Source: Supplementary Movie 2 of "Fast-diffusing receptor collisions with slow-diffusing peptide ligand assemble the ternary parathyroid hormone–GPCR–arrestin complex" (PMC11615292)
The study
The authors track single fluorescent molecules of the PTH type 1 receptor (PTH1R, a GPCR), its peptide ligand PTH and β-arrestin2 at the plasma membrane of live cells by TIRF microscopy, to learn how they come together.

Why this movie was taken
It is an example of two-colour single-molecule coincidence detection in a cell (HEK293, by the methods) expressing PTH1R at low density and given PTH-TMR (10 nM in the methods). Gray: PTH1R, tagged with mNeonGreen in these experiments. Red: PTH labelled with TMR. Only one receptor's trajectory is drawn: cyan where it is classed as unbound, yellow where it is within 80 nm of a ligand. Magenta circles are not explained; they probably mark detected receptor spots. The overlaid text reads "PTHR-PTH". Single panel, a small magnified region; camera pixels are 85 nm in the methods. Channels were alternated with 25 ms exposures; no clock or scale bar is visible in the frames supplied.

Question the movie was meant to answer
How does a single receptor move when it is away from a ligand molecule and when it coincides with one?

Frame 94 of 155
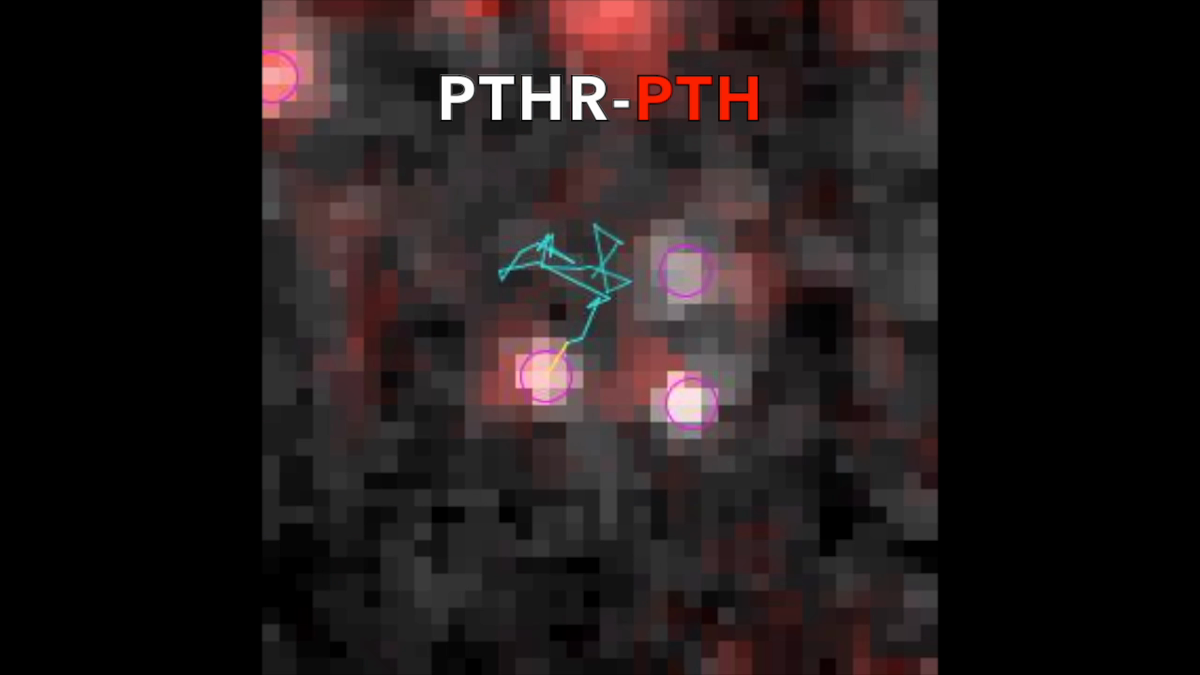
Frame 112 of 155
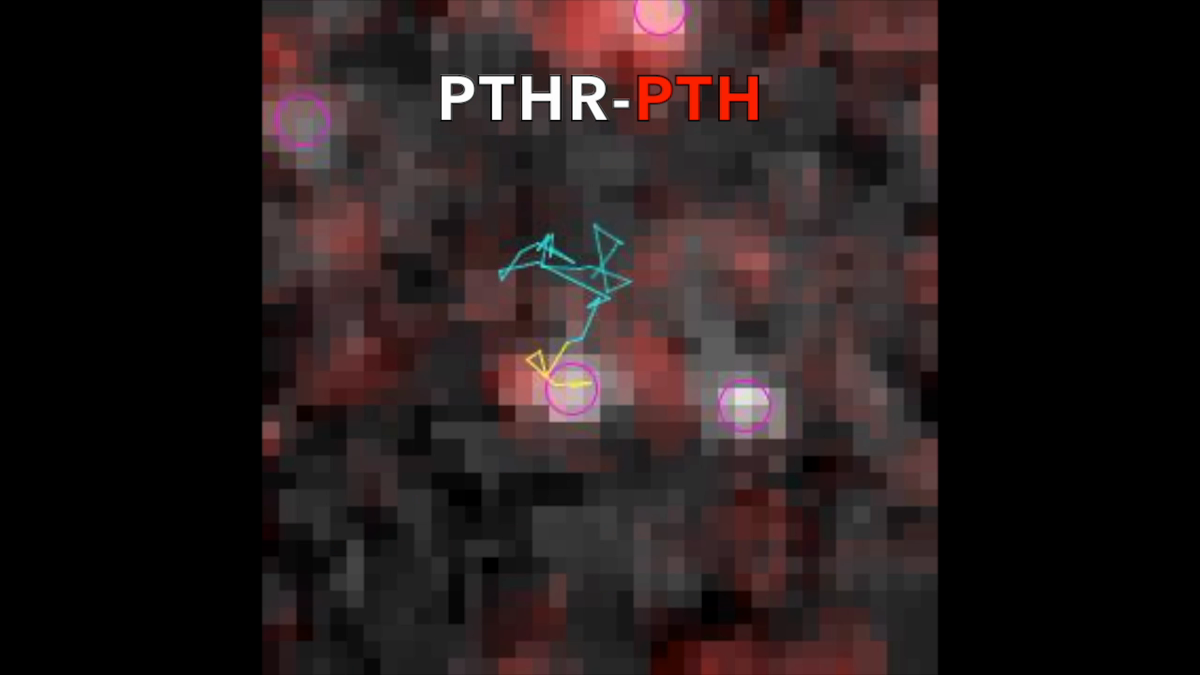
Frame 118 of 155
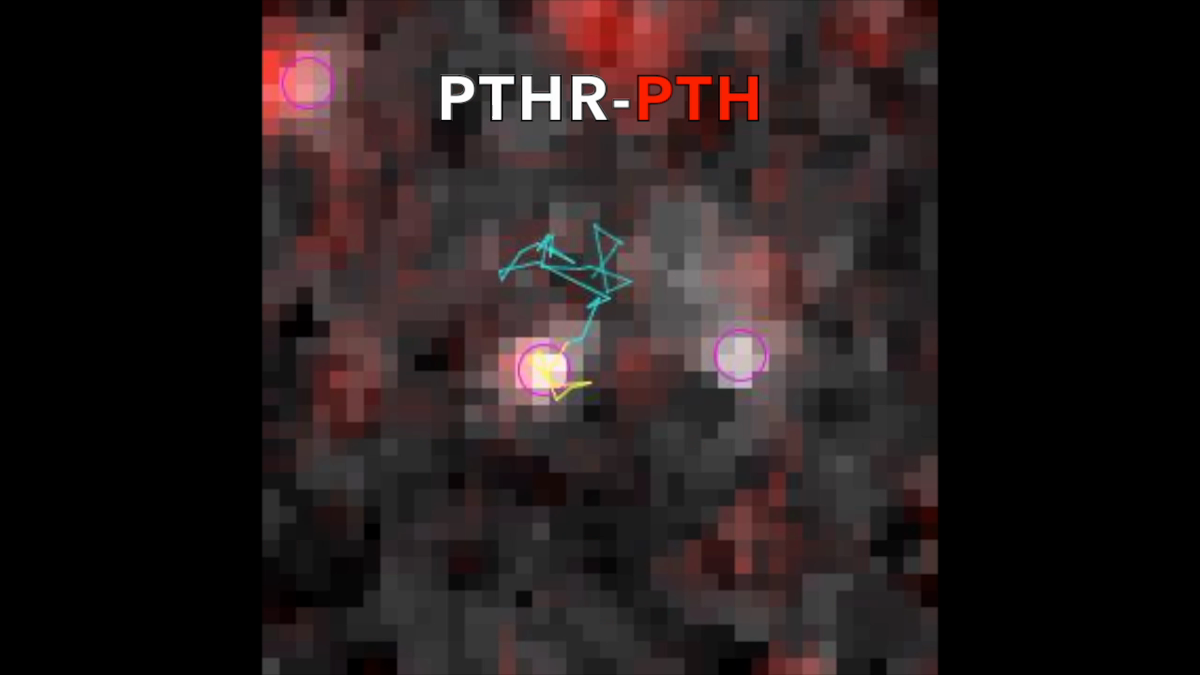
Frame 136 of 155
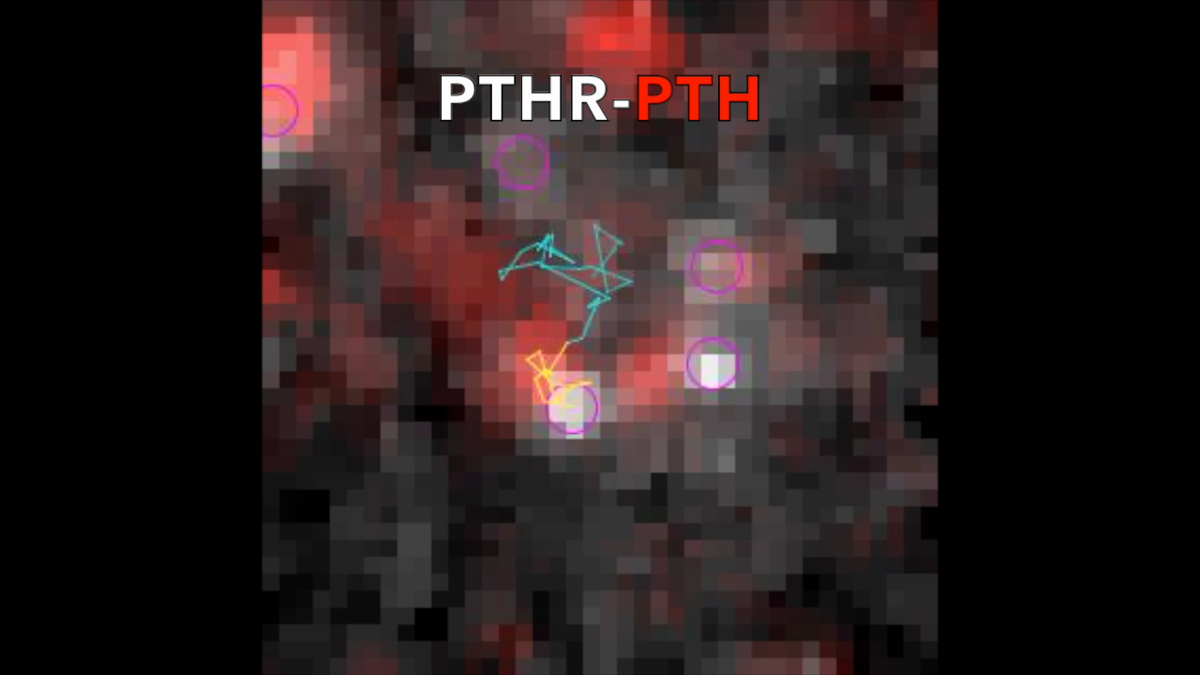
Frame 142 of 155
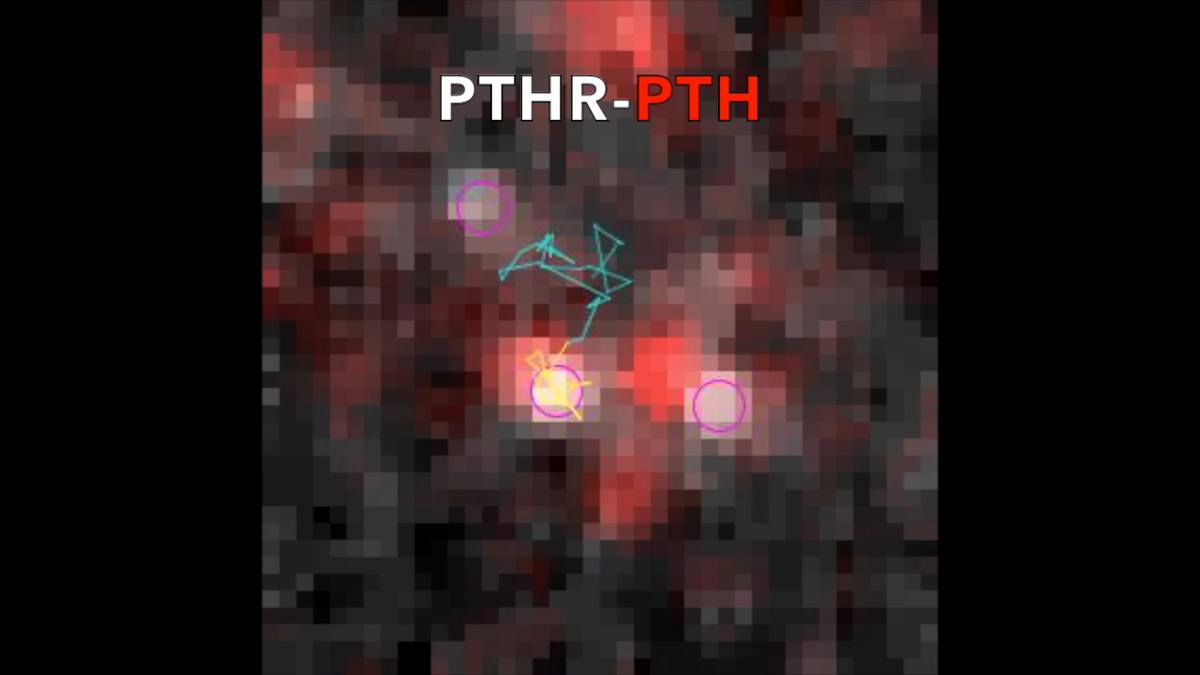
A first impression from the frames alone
Receptor stays confined around a peptide that does not travel with it. Seen: the yellow path folds back within about 0.3 by 0.4 µm while PTH stays put. The receptor is clearly displaced from PTH at frames 110 and 136-140, then returns at 118 and 142. Known: a stable receptor-ligand pair should share one trajectory within localisation error. Inference: this looks like repeated visits to fixed peptide inside a small membrane zone, or binding and rebinding there, not one mobile complex. If so, the label 'bound' covers co-confinement as well as occupancy.

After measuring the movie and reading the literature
"Bound" receptor wanders around a fixed peptide spot
In one receptor track (1 of 1 with an agonist), a receptor labelled as sitting on its hormone was measured 0.1-0.35 µm away from a nearly still hormone spot at most time points over 0.9 s, so here the label shows closeness and does not by itself show binding.

What cannot be tested comes first. This is one receptor in one cell. There are no registration beads, no raw channels, no occupancy signal and no second agonist trajectory, and my shared-motion test did not reach significance on the co-moving pair of Movie 3 (step correlation 0.32, p = 0.54).

PTH is thought here to be held almost still on the cell surface, and the receptor to diffuse until it meets it. A stable pair should then be about as still as the peptide. During the yellow stretch the PTH spot stays within about 0.1 µm, while the receptor covers about 0.3 by 0.4 µm. In 16-17 of 18 time points it lies more than the stated 80 nm from the displayed PTH. It is 260-350 nm away at file frames 109-115, 82 nm at 118, 306-362 nm at 136-139, and 185 nm at 142. The positions are autocorrelated, unlike white noise, and the mean-square displacement plateaus at about five times the fixed-cell curve.

I added artificial PTH on receptors in the same images. The method recovers it at 34-70 nm, or 152 nm with a one-pixel shift in each axis; separations above 240 nm were then 7%, against 7 of 18 observed. A shift of about that size is plausible. It explains an offset, less well the excursions.

Several results go the other way. Moving the anchor about 1.2-1.4 pixels lets the authors' rule, which tolerates two interrupted frames, run through the whole stretch. The scatter of separation alone fits 65 nm error in each channel (P = 0.19). The raw red channel gives 57 nm, although it is contaminated by receptor signal. The receptor slowed about 2.6-fold on entering yellow, as the authors say. The PTH fits are broad, and a second PTH may be present. An identity switch is possible, since linking reaches 0.6 µm and the spot is blurred or lost at two points.

An unlabelled neighbour was nearly as confined in the first part of the movie, but spread more widely during the yellow period, so whether PTH causes the confinement is open.

Supplementary Fig. 11A is this same cell, and its PTH track is a stationary dot with the receptor about 0.12-0.27 µm away, read by eye. The paper reports confinement at near-immobile PTH; what is left as new is the measured separation. Co-confinement or repeated approach is my preferred reading (about 50%); rebinding is not shown. Nothing here extends beyond this trajectory or contradicts the population data.

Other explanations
(1) Receptor bound throughout or most of the time, label kept by channel offset plus the gap rule (25%). For: cross-correlation peaks at 0-1 px in x, 1 px in y; a shifted anchor satisfies the rule; after removing 1 px in each axis the median separation is still 152 nm. Against: 3-4 time points near t36 and t45-46 remain above 180 nm after that shift, and the injection null with that shift is exceeded.
(2) Identity errors joining different receptors (20%). For: linking distance 0.6 µm, reported density around 1-3 per µm² from the plot axis only, spot blurred at t36 and no circle at t43, close to one of the two excursions. Not testable here.
(3) Pure localisation noise or display saturation (about 5%). An 80 nm per-axis error would give the observed spread (P = 0.20); 65 nm gives P = 0.003. Separation scatter alone is compatible with 65 nm error in both channels (P = 0.19), which goes against my reading; the autocorrelation goes for it.
(4) More than one PTH at the site: red brightens from about t40 and is gone by t50. Not excluded.
(5) Pair moving together on a flexible hyaluronan tether: shared steps not detected, but the test is weak.

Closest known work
PMC11615292 (source, opened): nearest. Same cell, confinement at near-immobile PTH, and the gap rule. Left as new: only the measurement that this labelled pair is mostly beyond 80 nm on displayed coordinates.
PMC10170156 (opened at passages): EGFR is confined before ligand and binds EGF preferentially in tetraspanin nanodomains; also separates confinement from occupancy; different receptor, no per-pair separation seen in those passages.
PMC4643199 (opened at passages): genuine GPCR interactions are hard to distinguish from chance colocalisation; concerns receptor-receptor dimers.
PMC4821244 (abstract only, not opened): FGFs held by pericellular glycosaminoglycan; lead only.

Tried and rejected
Raw red display channel: separation 57 nm, 14 of 18 under 80 nm, step correlation 0.90, which taken at face value contradicts my reading; set aside because that channel contains the receptor's gray signal and the fit was seeded on the receptor. 
Movie 3 as positive control for separation failed (R minus gray median 179 nm, 2 of 12 under 80 nm) because of saturation; replaced by injection. 
Top-left receptor/PTH pair too scattered to give a registration shift. 
A hole under bright receptors from subtracting gray: excluded, 14 at unliganded receptor centres against 13 in the ring.

